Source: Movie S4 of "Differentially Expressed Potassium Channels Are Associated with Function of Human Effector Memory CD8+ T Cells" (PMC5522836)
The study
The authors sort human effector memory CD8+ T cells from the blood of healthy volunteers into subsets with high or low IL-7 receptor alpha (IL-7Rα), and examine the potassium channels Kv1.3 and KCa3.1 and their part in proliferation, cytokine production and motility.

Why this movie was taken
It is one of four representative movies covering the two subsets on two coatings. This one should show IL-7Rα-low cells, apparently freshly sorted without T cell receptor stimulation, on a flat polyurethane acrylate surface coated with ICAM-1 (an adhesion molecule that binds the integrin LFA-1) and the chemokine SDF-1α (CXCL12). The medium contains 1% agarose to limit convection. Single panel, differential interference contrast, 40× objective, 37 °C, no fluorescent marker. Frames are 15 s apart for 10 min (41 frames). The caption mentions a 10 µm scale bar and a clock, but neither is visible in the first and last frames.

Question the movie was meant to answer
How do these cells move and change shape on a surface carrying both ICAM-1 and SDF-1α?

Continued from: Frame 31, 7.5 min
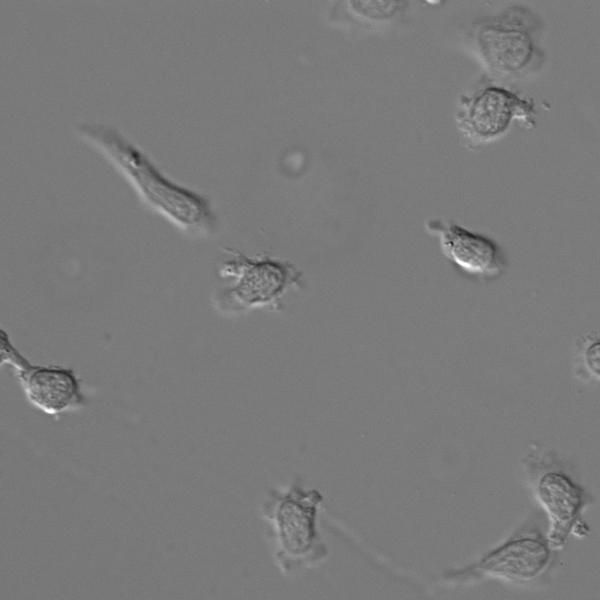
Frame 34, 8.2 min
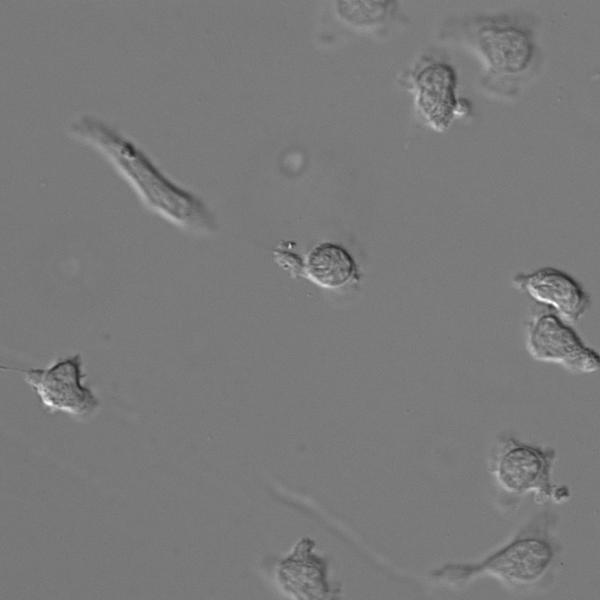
The fast upper cell now pushes forward with a bleb. At 7.8 min a smooth, clear dome with no visible ruffles bulges from its leading end. By 8.0 min the dome is a short, angular front and the body has advanced. This fits cortical contraction driving fluid outward, then actin rebuilding the cortex, so pressure probably adds to any LFA-1 grip in its recovery. The cell travels over a body length, then curves against the cell entering from the right edge.

The left-edge cell recovers from its loosened polarity. It stretches forward, then rounds its nucleus ahead of a necked granular uropod, advancing more than a nuclear length. The right-hand cell advances too, its uropod shrinking to a flank knob as its body swings round.

The intruder pulls its tail free of the necked cell, taking the granular body with it; the necked cell hardly moves and stays held by its thin tail. The follower's link to the departed leader thins to a thread, probably a stretched membrane tether. The former partner crawls off the strand toward the lower edge, exposing more of it. The column-shaped and upper-right cells stay put, the latter widening its lamellae.

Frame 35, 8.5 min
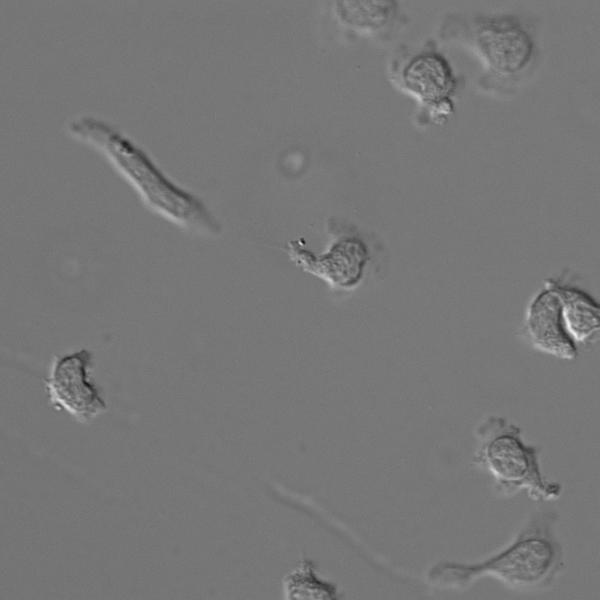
The crawlers are releasing their rears and redirecting their fronts, and a crowded encounter again reshapes cells without stopping them. The cell from the right edge draws in its long tail within 15 s and bends into a crescent around the fast upper cell, whose body slides past toward the edge with its small knob behind. Myosin II contraction probably powers the withdrawal, while contact moulds the soft cell body.

The right-hand cell moves its nucleus off to one side and gathers its flank knob into a granular uropod in line behind, so its swing has become a committed turn. The intruder advances behind a fresh ruffled lamella, stretching its rear into a neck with the captured granular body at its end. The left-edge cell's round nucleus becomes indented as its uropod follows and a lamella opens on its flank.

The follower's sharp thread is gone, leaving at most a faint blurred line, and its rear flattens, so the tether has probably broken, slackened or left focus. The necked cell barely shifts, but the tip of its tail, beside the strand, spreads into a flat lobe. The column-shaped and upper-right cells stay anchored.

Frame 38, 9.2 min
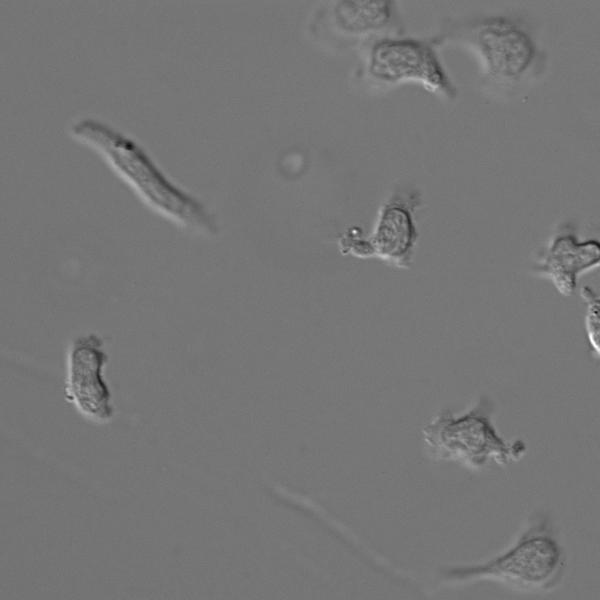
The crawlers differ most in how firmly they hold the surface. Beside the crescent cell, one body blurs into a smooth bright dome at 8.8 min and is back in sharp focus by 9.0 min. It is probably the fast upper cell lifting again, which would fit weak LFA-1 grip, although pushing up against its neighbour could also raise it. The crescent cell unbends and becomes lobed and spiky, its polarity unsettled.

The left-edge cell travels more steadily, about a nuclear length. Its nucleus rounds, then elongates, while fine retraction fibres trail from its uropod and mostly vanish by 9.2 min, as expected when rear contraction outpaces release at the last adhesions. The intruder advances with its nucleus round, then flattens into a wide ruffled front; the captured granular body stays tethered at its rear tip and follows. The right-hand cell absorbs most of its uropod and elongates between two neighbours.

The follower straightens with little travel; the faint line behind it stays put, suggesting surface residue. The former partner leaves view. The necked cell's nucleus creeps a little further from the strand as the lobe at its tail tip thins and begins to shorten, so the rear is starting to yield. The column-shaped and upper-right cells stay anchored.

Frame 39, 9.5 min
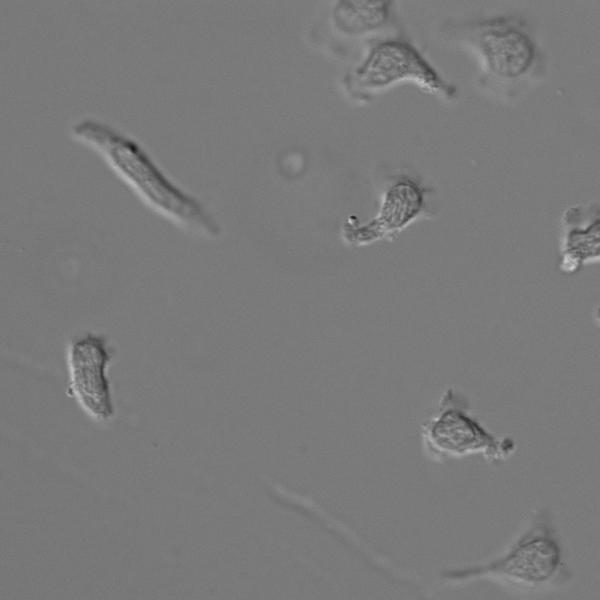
The crawlers are consolidating polarity, and in the left-edge cell the front moves before the rear. Within about 15 s its nucleus advances roughly half its length toward the leading side, while the uropod tip and its granule barely move, so the neck stretches and fills out. Adhesion probably still holds the rear, and myosin II has yet to haul it in.

The crescent cell settles its unsteady polarity. It loses most side spikes, spreads a thin lamella and moves toward it, gathering a bright, probably raised knob behind. The fast upper cell has almost left view.

The intruder trades its wide ruffled front for a compact shape around a rounder nucleus, the captured granular body still held at its rear tip, but it keeps a narrow side projection that may become a new front. The right-hand cell arches between a spreading lamella and a tapered rear, so its uropod was flattened and drawn out more than absorbed.

The follower hardly travels, the necked cell keeps its thin tail without clear movement, and the column-shaped and upper-right cells stay anchored.

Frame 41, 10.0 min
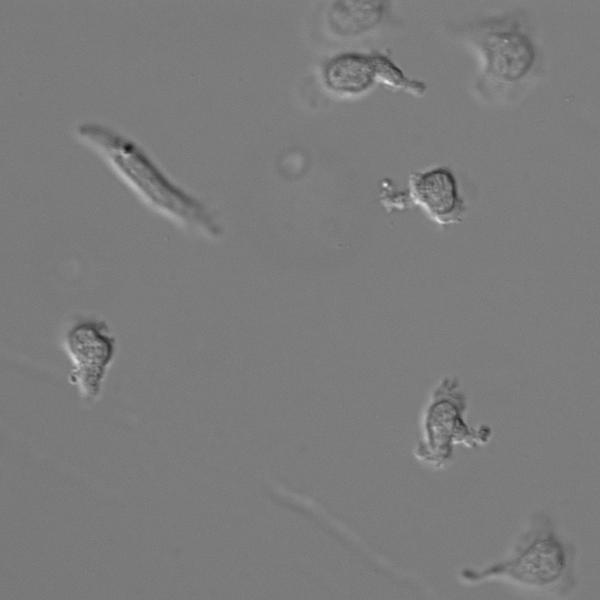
The rear contraction awaited at 9.5 min now arrives in the left-edge cell. By 9.8 min its stretched neck has collapsed, the anchored tip and its granule have jumped forward, and the body has rounded. The nucleus then advances as the rear lags, re-forming a thin neck. This stepwise cycle fits myosin II tension overcoming the last LFA-1 adhesions.

The right-hand cell moves about a nuclear length, its nucleus rounded ahead of a pinched, tapered uropod. The follower resumes slow travel, gathering its nucleus into one end while the other narrows and shortens. The intruder's side projection does become a ruffled front, but a second opens opposite, its nucleus stretched between and the uropod, with its captured granular body, left on its flank. The crescent cell exits, knob last.

The necked cell's tail tip shortens into a small knob and draws toward the body, which edges further from the strand. This end is therefore the rear, crawling so slowly that its tail takes minutes to release. The column-shaped and upper-right cells stay anchored to the end, so the shared coating supports both crawling and shape change without travel.

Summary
These CD8+ T cells move by repeatedly coupling a ruffled front to a contracting rear. From other work, CXCL12 activates LFA-1, which grips ICAM-1 while actin pushes the front and myosin II pulls the rear; no label tests this here. By 1.5 min the initially touching pair had repolarised into fast crawlers. From 3.0 to 5.5 min crawlers alternated between one front and two competing fronts, with the nucleus following the winner. Anchored tails recoiled at 3.8–4.0 and 9.8 min. One fast cell apparently lifted, re-attached and blebbed between 7.2 and 8.0 min. Contacts slowed or redirected cells without stopping them for long. The column-shaped and upper-right cells changed shape but stayed put.

The necked cell is a slow crawler. Its flat lobe kept protruding and withdrawing on the side away from the strand, and from about 4.2 min its nucleus crept that way, just over one nuclear length by 10.0 min. Its rear stayed near the strand, was drawn into a thin tail and began to retract only at the end. Between 5.0 and 5.5 min the intruder took a granular body from its neck and carried it to its own rear.

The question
The movie answers it largely. On the combined coating most cells crawl, changing direction often: the left-edge cell covers roughly 18 nuclear lengths of path and ends about ten from its start (0.0, 3.0, 5.0, 7.5, 10.0 min). Crawlers alternate between broad lamellae, rounded or stretched nuclei and narrow uropods (3.0, 5.0, 10.0 min). A minority remain in place while reshaping, notably the column-shaped cell in every frame shown. In the companion movie of the same subset on ICAM-1 alone (Movie S2), four of five spread cells moved less than a nuclear length in ten minutes, whereas the companion movie of IL-7Rα-high cells on both ligands (Movie S3) again shows widespread crawling. This fits SDF-1α turning adhesion into travel, but one field per condition cannot prove it, and nothing here reports channel activity. No visible scale bar means no absolute speeds, and focal drift makes thin lamellae and lifting harder to judge.

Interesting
1. The uropod persists while fronts compete. The nucleus lies between opposing lamellae with the knob on its flank (4.0, 5.5 and, in the intruder, 10.0 min). Rear identity may outlast front identity. I am fairly sure of the geometry, less of the mechanism. Imaging F-actin, myosin II and the centrosome, with and without blebbistatin, would test it.

2. The column-shaped cell's nucleus and granule shift toward one end while a neighbour touches it (about 6.5–7.2 min) and return by 10.0 min, while the far tip stays fixed. The cell may generate force but fail to release adhesions: blocking calpain in other T cells on ICAM-1 leaves them elongated with an attached rear and no uropod (PMC2994845). I am fairly sure of the movement. Traction imaging, a calpain activity probe and graded LFA-1 blockade could separate failed release from weak polarity.

3. Particles picked up by crawling cells end at the rear. The intruder's granular body crosses its nucleus to the opposite flank (5.5–7.0 min) and then trails from its rear tip, and a surface particle met by the left-edge cell at 1.5 min probably reaches its rear arm by 3.0 min. Rearward transport of the cell surface would explain both. I am sure of the transfer between cells, less of the mechanism. Coated beads with an actin reporter would test it.

4. The fast upper cell alternates crawling with apparent lifting (7.2 and probably 8.8 min) and makes one bleb (7.8 min), suggesting weak adhesion with pressure-driven protrusion. I am only tentatively sure, given focus changes. Interference reflection microscopy with an actin reporter would show contact area and bleb cortex.

